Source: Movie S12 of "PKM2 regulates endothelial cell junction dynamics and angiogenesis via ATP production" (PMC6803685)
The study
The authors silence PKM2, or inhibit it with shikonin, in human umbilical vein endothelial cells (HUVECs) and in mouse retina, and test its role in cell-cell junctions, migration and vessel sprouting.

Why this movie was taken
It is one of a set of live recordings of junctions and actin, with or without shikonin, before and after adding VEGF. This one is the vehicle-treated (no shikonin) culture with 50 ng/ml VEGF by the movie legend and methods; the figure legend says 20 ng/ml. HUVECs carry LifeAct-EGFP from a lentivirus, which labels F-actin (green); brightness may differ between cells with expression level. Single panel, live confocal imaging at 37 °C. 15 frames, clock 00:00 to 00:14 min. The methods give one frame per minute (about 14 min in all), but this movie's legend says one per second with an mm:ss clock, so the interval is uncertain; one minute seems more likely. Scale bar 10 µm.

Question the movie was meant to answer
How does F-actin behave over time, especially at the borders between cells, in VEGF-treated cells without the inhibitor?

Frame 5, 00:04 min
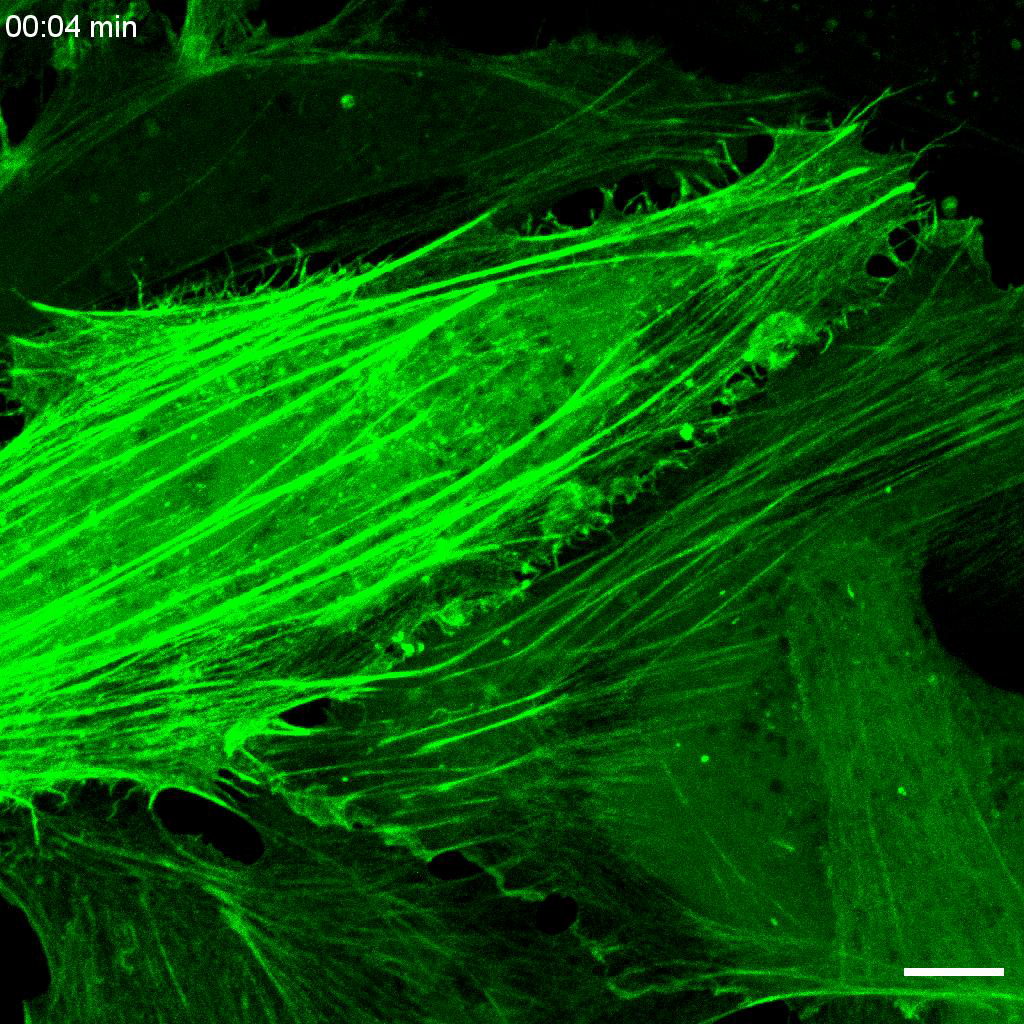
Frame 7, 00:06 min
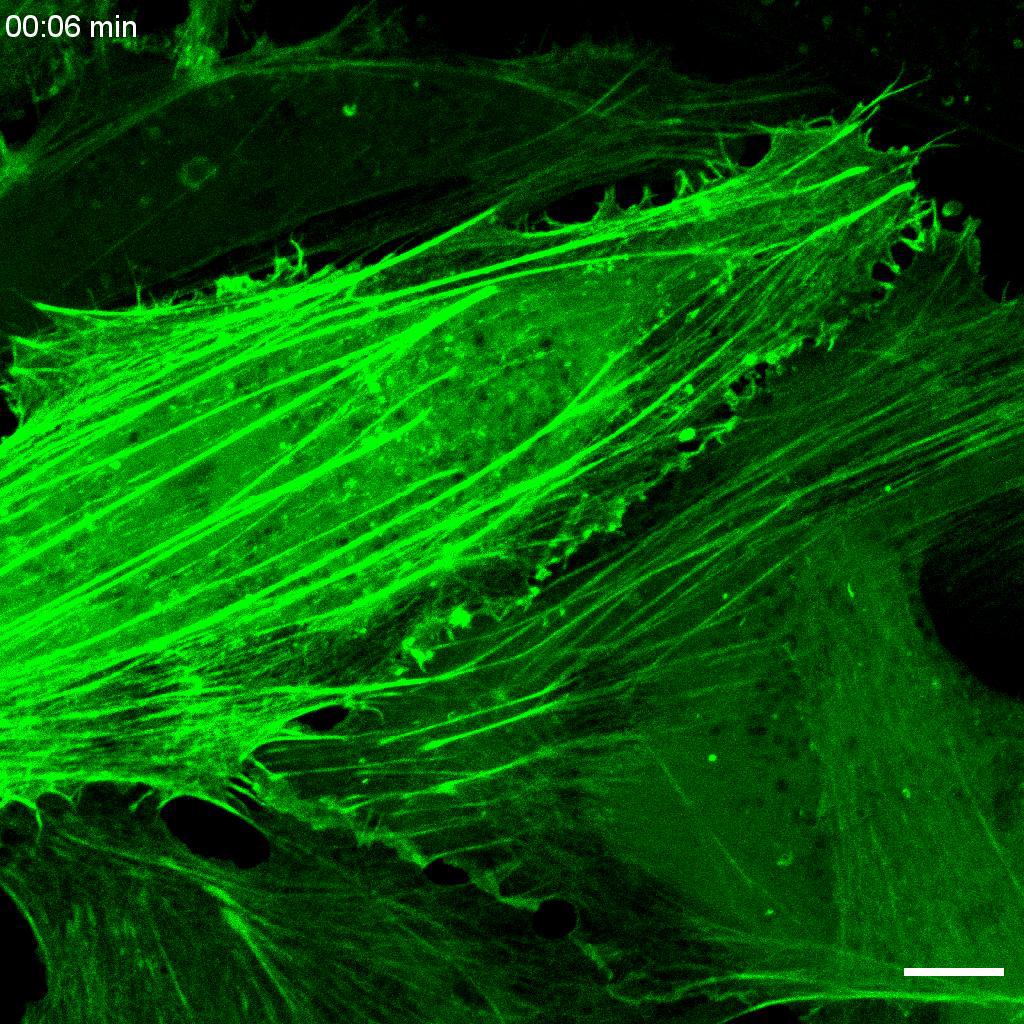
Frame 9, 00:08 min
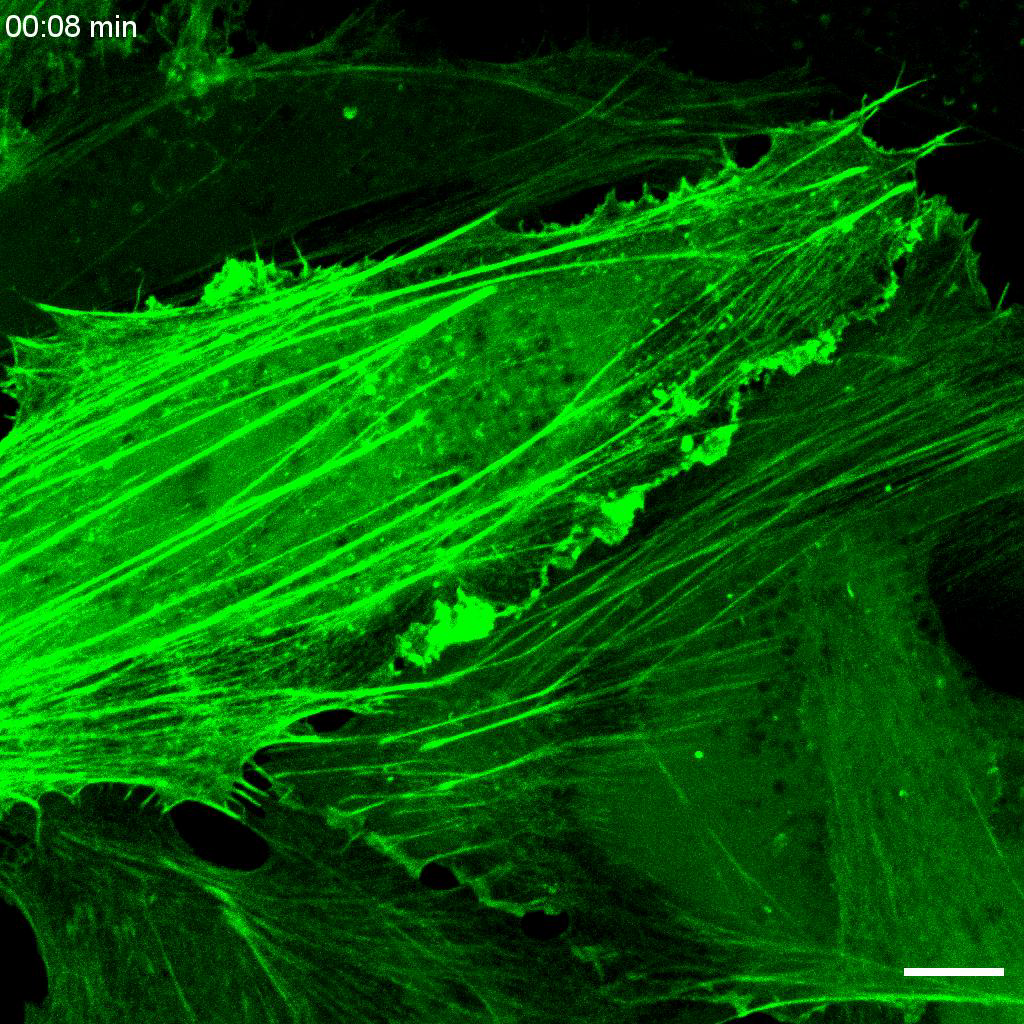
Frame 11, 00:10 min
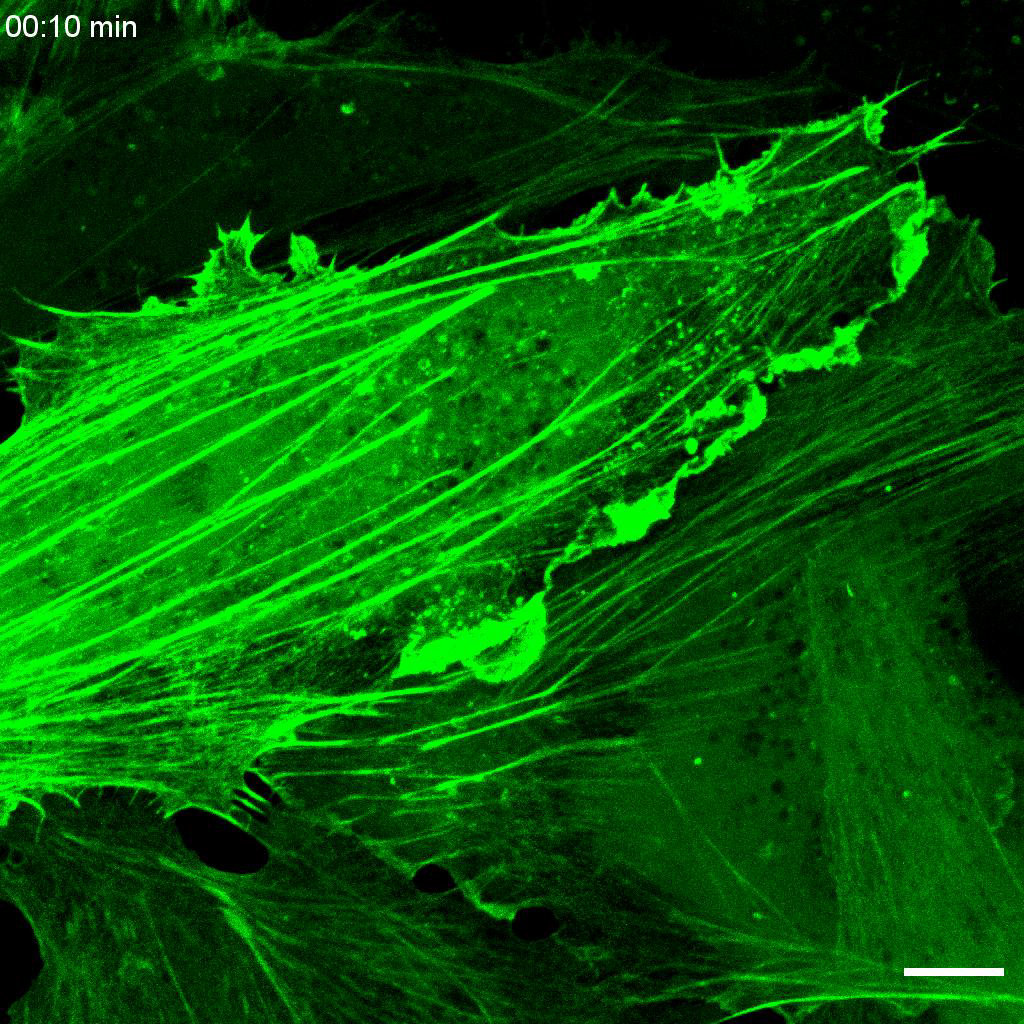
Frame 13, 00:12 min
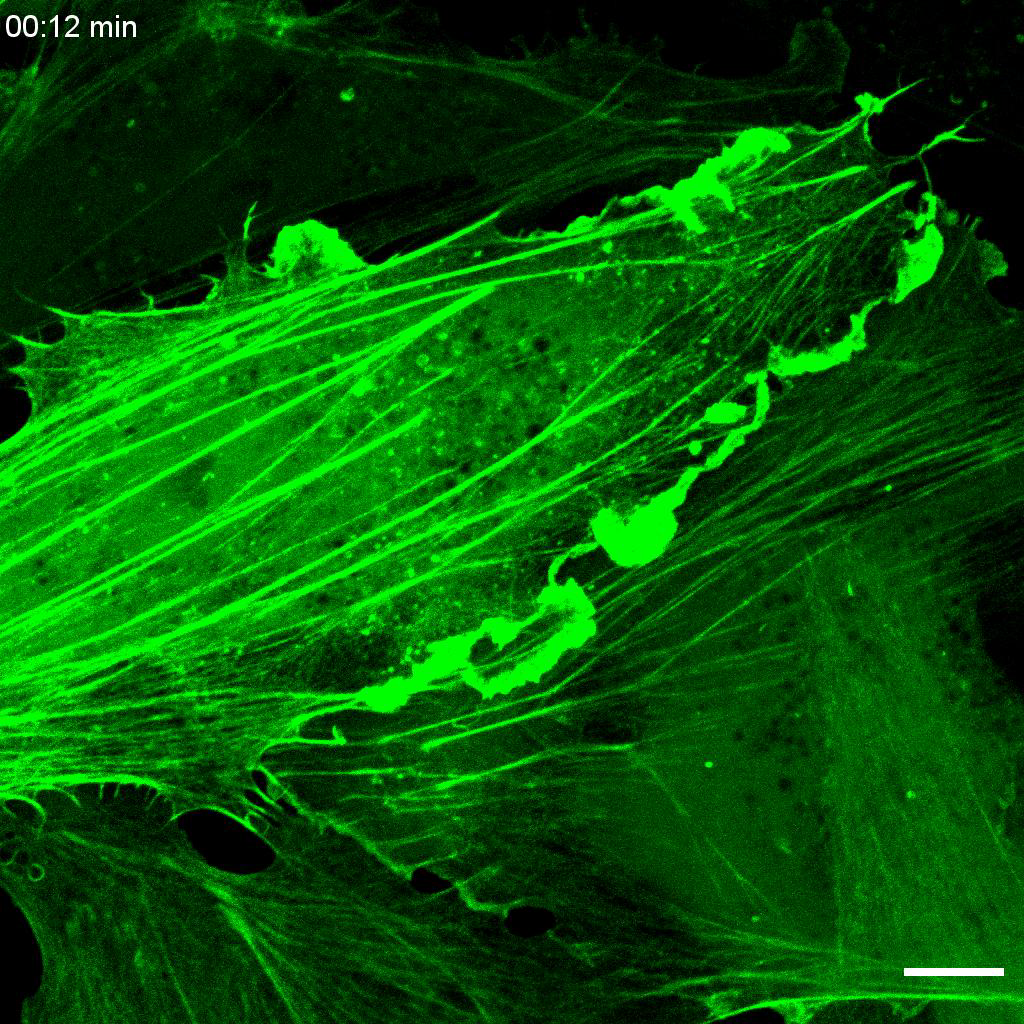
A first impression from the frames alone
A faint F-actin ring appears in the upper neighbour and expands in place, then is lost, around the start of the central cell's burst. The notes do not mention this. A small closed ring of LifeAct signal appears in frame 7, is clearly wider in frame 8, and by frame 10 is a larger, ragged, broken outline centred on about the same site. It is not distinct afterwards. Growth-factor-treated cells are known to form circular dorsal ruffles, and other cells form expanding ventral actin waves. Endothelial cells can also seal transcellular openings with actin-rich ventral membrane. Outward expansion fits a wave or early dorsal ruffle better than a closing hole (inference). The ring appears one frame before the central cell's broad ruffling begins, so a shared trigger such as VEGF or light could have reached both cells. If so, the response is not only a border response.

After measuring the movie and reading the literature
An actin ring widens inside a VEGF-treated cell
In one VEGF-treated human vessel-lining cell, a thin actin ring appeared away from the cell's borders, grew wider over four frames, met ruffles coming from a cell corner and vanished, resembling actin rings already described in other growth-factor-treated cells; whether VEGF caused it is untested.

First, what could not be tested. VEGF as cause, ventral or dorsal position, and frequency all need data that do not exist here: there is one ring, in one cell, in one of four LifeAct movies.

The ring itself is real. Nothing ring-like stands at the site in frames 1-6. In frame 7 a closed ring of 1.3 µm radius appears; it is 2.3 µm in frame 8, 2.4 µm and incomplete in frame 9, ragged at 2.9-3.5 µm in frame 10, and gone in frame 11. Among 140 centres per frame in this cell, a near-complete ring is found only in frames 7-10. The frame 8 interior is at its own baseline, so the ring does not bound a hole. Against a smooth front: growth nearly stalls at frame 9, segmentation loses the ring there, and the frame 10 outline includes other ruffles.

The first reader missed that the ring has company. Loops emerge at the upper-left corner in frames 8-9, and in frame 10 a ragged band links that corner to the ring. The cell then extends rounded lamellipodia at its upper border in frames 12-15. The suggestion that the ring precedes the central cell's burst fails: that cell's smaller ruffling is already seen in frames 3-5.

The best reading is one expanding actin front (72%). Ventral and dorsal are close to even. In-focus contact with a stress fibre, a possibly nuclear site and an undepleted frame 8 interior favour ventral; published dorsal ruffles avoid nuclei and have depleted interiors. But the few interior pixels in frame 10 are slightly low, and growth of about 1 µm per minute is slower than published fronts. Several fast rings caught at minute intervals, or a lamella of another cell, remain possible.

S11 shows this field before VEGF with no ring in the visible strip, but the clock hides part of the site and there was no positive control. No clear match was seen in the shikonin movies, by eye only; the detector was not discriminating.

The paper describes only junctional protrusions and gaps; Figure 7B crops junctions and 7D counts them. The nearest opened paper shows EGF-induced ventral rosettes in carcinoma cells that expand, merge with the edge and vanish in minutes. What remains new is the cell type and factor, on a count of one: an overlooked, probably ordinary event.

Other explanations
1. Circular dorsal ruffle (34%, part of the 72%): point onset and ring growth fit; no contraction or vesicle is seen, though minute sampling could miss it; growth of 1 µm per minute or less is slower than published 0.10 µm/s, which speaks against both a typical dorsal ruffle and my single-front reading. 2. Separate fast rings aliased by minute sampling (10%): at 0.10 µm/s a front moves about 6 µm per frame; the near-stall in frame 9 and changed shape in frame 10 fit this; four frames centred on about the same site speak against it. 3. Dim lamella or ruffle of another cell from the corner (12%): the frame 10 band joins the corner to the ring; frames 7-8 show an isolated closed ring first. 4. Transcellular hole being sealed (3%): interior not dark, ring widens. 5. Debris or a floating object (2%): the outline changes size and shape. 6. Nuclear actin (1%): the front joins ruffles at the cell corner. Focus drift: registration shifts of a few pixels are seen and would not make a growing ring; focus itself was not measured.

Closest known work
Nearest, opened in passages: PMC4370635. EGF or ARF6 activation in MDA-MB-231 cells gives ventral F-actin rosettes that expand as waves, disassemble in minutes and often merge with the cell edge. Same: growth factor setting, expanding ring, minutes-long life, edge activity nearby. Differs: carcinoma cells, TIRF proof of ventral position, cortactin marker. What is left as new: only the cell type and factor (one HUVEC with VEGF), with position and cause unproven. PMC4289068 (opened in passages) and PMC5481797 (opened in passages): fibroblast circular dorsal ruffles start at points, expand as rings, fuse or annihilate on collision; faster, wider (about 5 µm), avoid the nucleus, usually contract. PMC5738342 (opened in passages): VEGF and JAIL in HUVECs; passages found describe junctional behaviour. PMC8145957 (opened in passages): most VEGFR2 enters HUVECs by macropinocytosis with VEGF; no actin ring in the passages read. PMC11507850 (opened in passages): ruffle review, no VEGF endothelial ring in those passages. PMC4320108 (not opened, abstract only): local lamellipodia in confluent endothelium. Ten title-and-abstract searches (35 among them) found no expanding interior ring in VEGF-treated HUVECs; this is weak evidence of absence.

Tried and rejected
Transcellular hole (interior not dark). Noise (null test). Static debris (absent before frame 7). Blind ring detectors: the first returned no printed scores and showed no S14 panel, its hits in S12 being border ruffles; the second ranked the ring seventh in S12, with S11 hits as strong; neither is used as evidence of absence. S14 rings: rims round dark holes that persist and do not widen, not counted. Ring as herald of the central cell's burst: rejected, since smaller ruffles of that cell are seen by eye in frames 3-5, before the ring, and corner ruffling in frame 1. One-second interval: would need about 1 µm/s growth against published 0.10-0.18 µm/s, so minutes are more likely; measured growth is then slower than published, not a match. Off-fibre pixel counts: fit invalid.

